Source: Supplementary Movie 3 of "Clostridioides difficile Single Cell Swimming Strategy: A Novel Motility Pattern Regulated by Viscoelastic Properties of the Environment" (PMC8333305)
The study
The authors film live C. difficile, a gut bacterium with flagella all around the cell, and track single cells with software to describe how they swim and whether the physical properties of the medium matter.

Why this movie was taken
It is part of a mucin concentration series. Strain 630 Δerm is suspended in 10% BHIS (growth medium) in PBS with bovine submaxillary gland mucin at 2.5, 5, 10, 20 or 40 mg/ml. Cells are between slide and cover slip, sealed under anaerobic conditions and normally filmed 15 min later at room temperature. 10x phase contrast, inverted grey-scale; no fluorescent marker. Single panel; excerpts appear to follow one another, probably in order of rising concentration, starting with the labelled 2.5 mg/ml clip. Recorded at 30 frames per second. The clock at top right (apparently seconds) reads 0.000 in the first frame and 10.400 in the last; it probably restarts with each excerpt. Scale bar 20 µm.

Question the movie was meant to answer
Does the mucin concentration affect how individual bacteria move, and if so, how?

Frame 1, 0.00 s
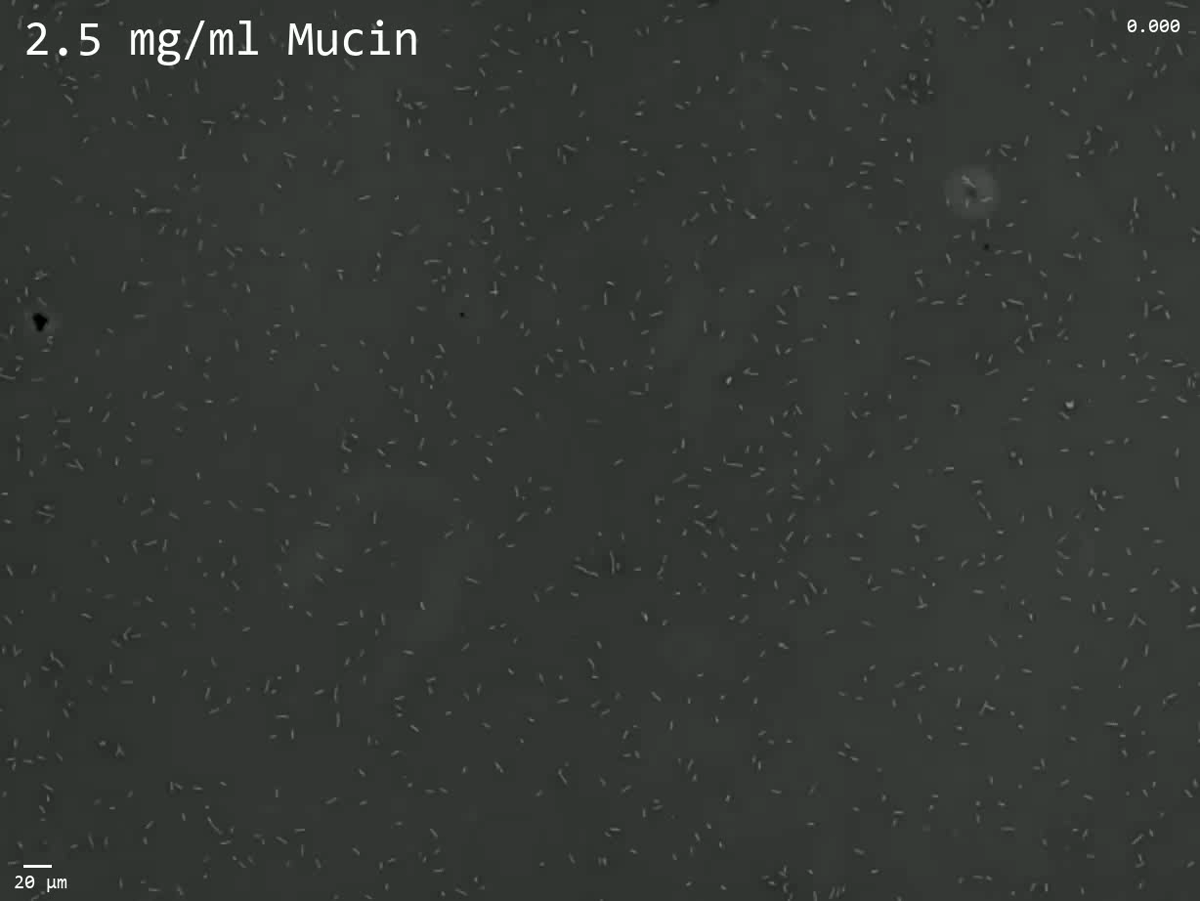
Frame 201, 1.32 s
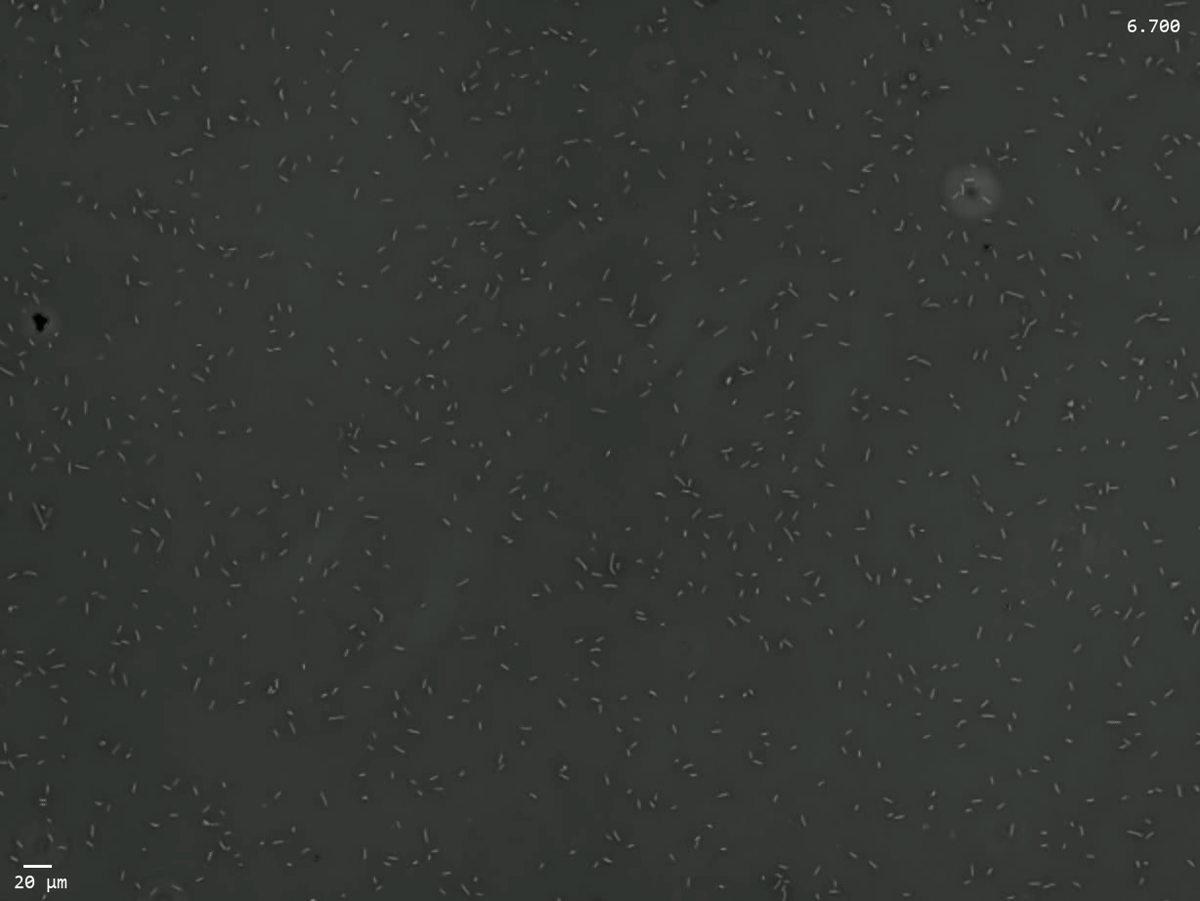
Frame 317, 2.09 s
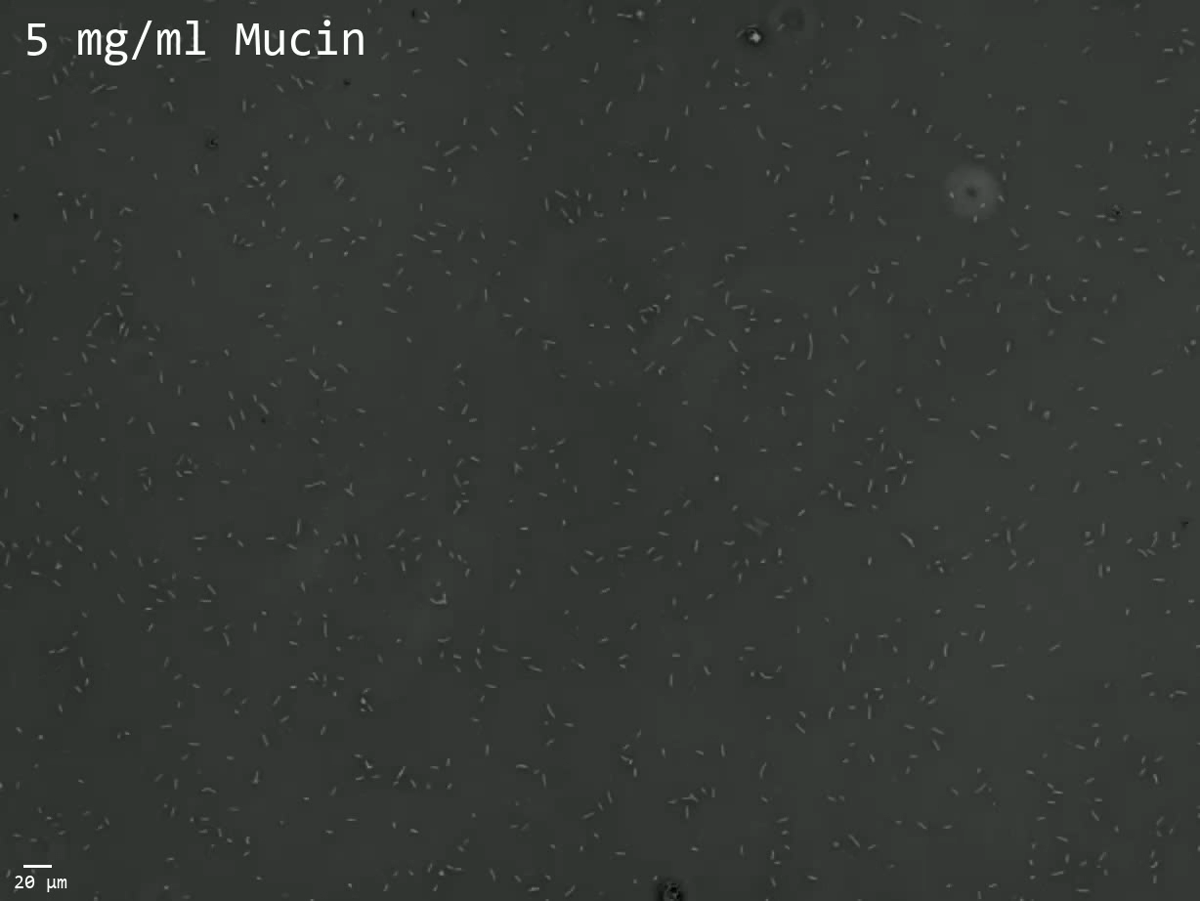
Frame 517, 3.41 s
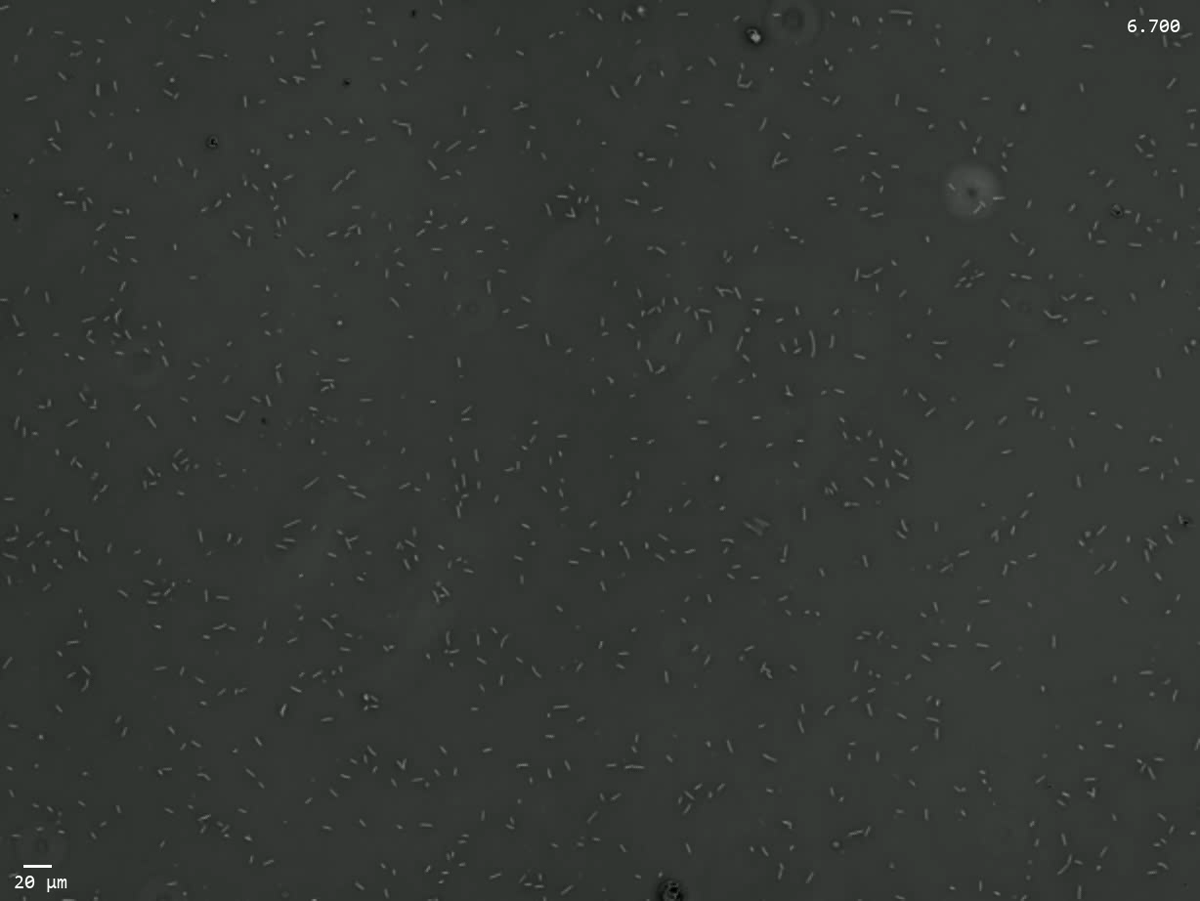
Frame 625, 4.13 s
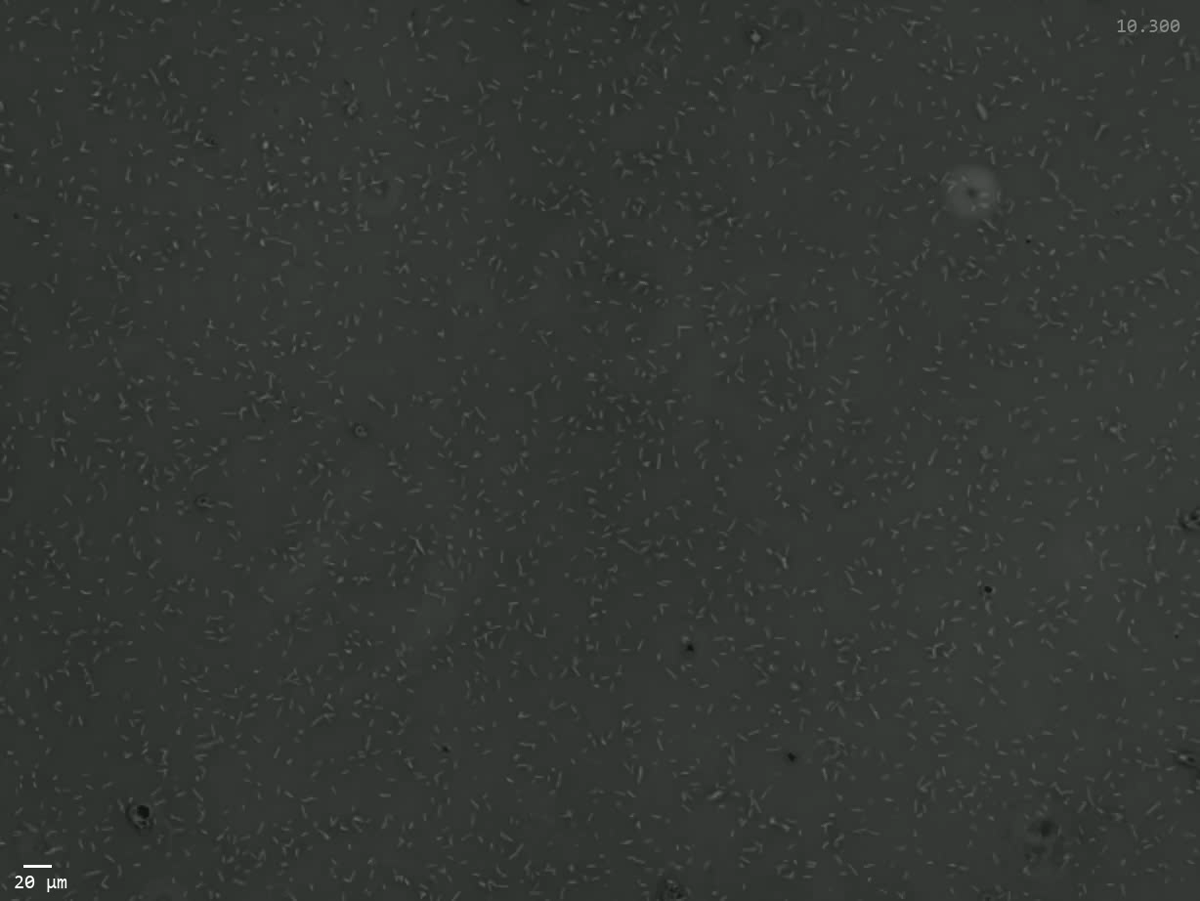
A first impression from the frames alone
Mucin lengthens the time between reversals while speed within a run hardly changes. The notes measured strokes of about 2.5 µm and 0.4 s at 5 mg/ml, 4 µm and 0.8 s at 10, about one reversal in 8 s at 20, and about 95% of tracked rods not reversing over a few seconds at 40. Run speed stays at about 5-9 µm/s from 5 mg/ml upward. Motility therefore appears to be produced at low dose too, but it cancels. A switch in net transport set by reversal timing differs from simple drag, which would slow strokes without removing reversals. Inference: flagellar load or chain elasticity may stabilise the bundle or delay motor switching. The cause is not visible.

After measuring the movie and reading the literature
Mucin delays reversals; swimming speed changes little
In one film per dose, C. difficile in thicker mucin swam at about the same speed but went much longer before backing up, which its authors largely report; at a middle dose, cells that backed up often did so at rather regular intervals.

What could not be tested comes first. There is one mucin movie with one preparation per dose, I had every third frame, clips last 10 s, and no flagella are visible. So dose cannot be separated from preparation here, and cause is untested.

The kinematic claim holds with a qualification. At 5 mg/ml rods shuttle in strokes of 0.4 s and 2.8 µm; at 10 mg/ml 0.8 s and 4.5 µm. Reversals of at least 3 µm come once per 1.6 s at 10 mg/ml (833 cells), once per 6 s at 20 (593) and once per 37 s at 40 (584); at 40, 9% of 1071 three-second windows contain one. Noise-corrected rms speed stays between 6 and 7.6 µm/s. Against strict flatness, 20 mg/ml is about 20% faster than 10, and the median speed of completed strokes falls with dose (7.8 at 5 mg/ml to 4.0 at 40), where only a minority of cells complete strokes. Detected rates also rise between 2.5 and 5 mg/ml because the shortest strokes are missed, so the ordering is firm only from 5 mg/ml up. At 40 mg/ml the small-threshold rate equals the noise rate.

In 3 of 3 PVP movies reversals are far rarer at 3.2% than at 0.4-0.8%, though not monotonically, and speed varies up to 1.9-fold.

Most of this is the paper's own message: fewer turnarounds and longer runs, back-and-forth at 2.5-10 mg/ml and long runs at 20-40, three replicate rose plots, and a proposed reduction in switching frequency. The reader's mechanism is close to the authors' and stays inference. Near-constant run speed in mucin is a small addition.

One thing I did not find there is regularity. At 10 mg/ml, 372 of 833 cells had enough strokes to score; their median within-cell variation is 25%, against 64% for shuffled steps and 61-67% for simulated random switching. The autocorrelation dips at 0.8 s and rebounds near 1.8 s. Five of nine low-to-middle PVP clips agree (16-28%). Seven of 13 scorable clips overall do not, mostly where strokes are too short to resolve. I therefore limit the claim to frequently reversing 630 Δerm cells at intermediate polymer. The nearest opened paper is on Vibrio alginolyticus, with peaked, non-random intervals from one polar flagellum; V. cholerae keeps its turning frequency in mucin. Polymer-tuned regular timing in a bacterium flagellated all round was not found in my searches. Full-rate tracking over minutes would test it.

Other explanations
(a) Speed, not run time, carries the change: about 5%. Rms speed changes by at most about 25%, and the completed-stroke decline would reduce, not create, displacement.
(b) Low-dose strokes are Brownian or compression noise: against at 5 and 10 mg/ml (axial variance 60 and 47 vs transverse 7.5 and 7.0; 1.35 and 0.92 vs 0.23 and 0.20 apparent reversals/s). Not excluded for part of the 2.5 mg/ml clip.
(c) Stage vibration or common flow: against; subtraction of the mean field leaves the oscillation, though 10 mg/ml has the largest common motion.
(d) Mislinking: affects the tails at 20 and 40 mg/ml (0.1-s 'runs') and removes 116-255 cells per clip there; order survives.
(e) Elastic recoil from mucin: about 10% at 10 mg/ml; the paper reports jitter without polymer.
(f) Preparation, time or cell density instead of dose: not testable here (10 mg/ml is about twice as dense as 5); the three replicate mucin rose plots agree on short tracks at 2.5-10 and long tracks at 20-40.
(g) Bundle stabilisation without changed motor switching: open, about 25%.
(h) Regularity produced by hysteresis or by selecting frequent reversers: against, since random switching run through the same filter gives 0.61-0.67. The simulation was at 0.1 s; the 0.133 s PVP sampling was not simulated.

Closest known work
PMC8333305 (source, opened): nearest for the main claim; same movie, dose effect and switching inference. Left over: mucin speeds and stroke times, and regular timing.
PMC4640873 (Vibrio alginolyticus, opened at selected passages): nearest for the timing; intervals peaked at about 0.27 and 0.37 s, non-Poisson, oscillating correlation function. Differs: one polar flagellum, no polymer dose. Left as new: regular timing in a peritrichous species whose interval lengthens with polymer.
PMC8478464 (Vibrio cholerae, opened at selected passages): peaked run durations, turning frequency in mucin unchanged, unlike here.
PMC10098170 (same group, opened at selected passages): restates that long runs need polymer or mucin; studies nutrients.
PMC8440544 (E. coli motor, opened at selected passages): load inhibits switching, then adapts.
PMC7522084 and PMC4302598 (abstract openings only): forward-backward E. coli; Caulobacter in viscoelastic media.

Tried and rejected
First tracking script returned no output; rewritten. Single-exponential autocorrelation fits failed at 2.5-5 mg/ml and were discarded. Lag-1 motility selection was biased and replaced. A simulation loop crashed after its useful rows; real-data part rerun. Forward/backward difference at 10 mg/ml (0.22) and successive-interval correlation (-0.25) were not tested against a null and are not used. Not run: simulation at PVP sampling, full frame rate. Videos 2, 4, 8, 9 and the other five strains in Video 1 not analysed.

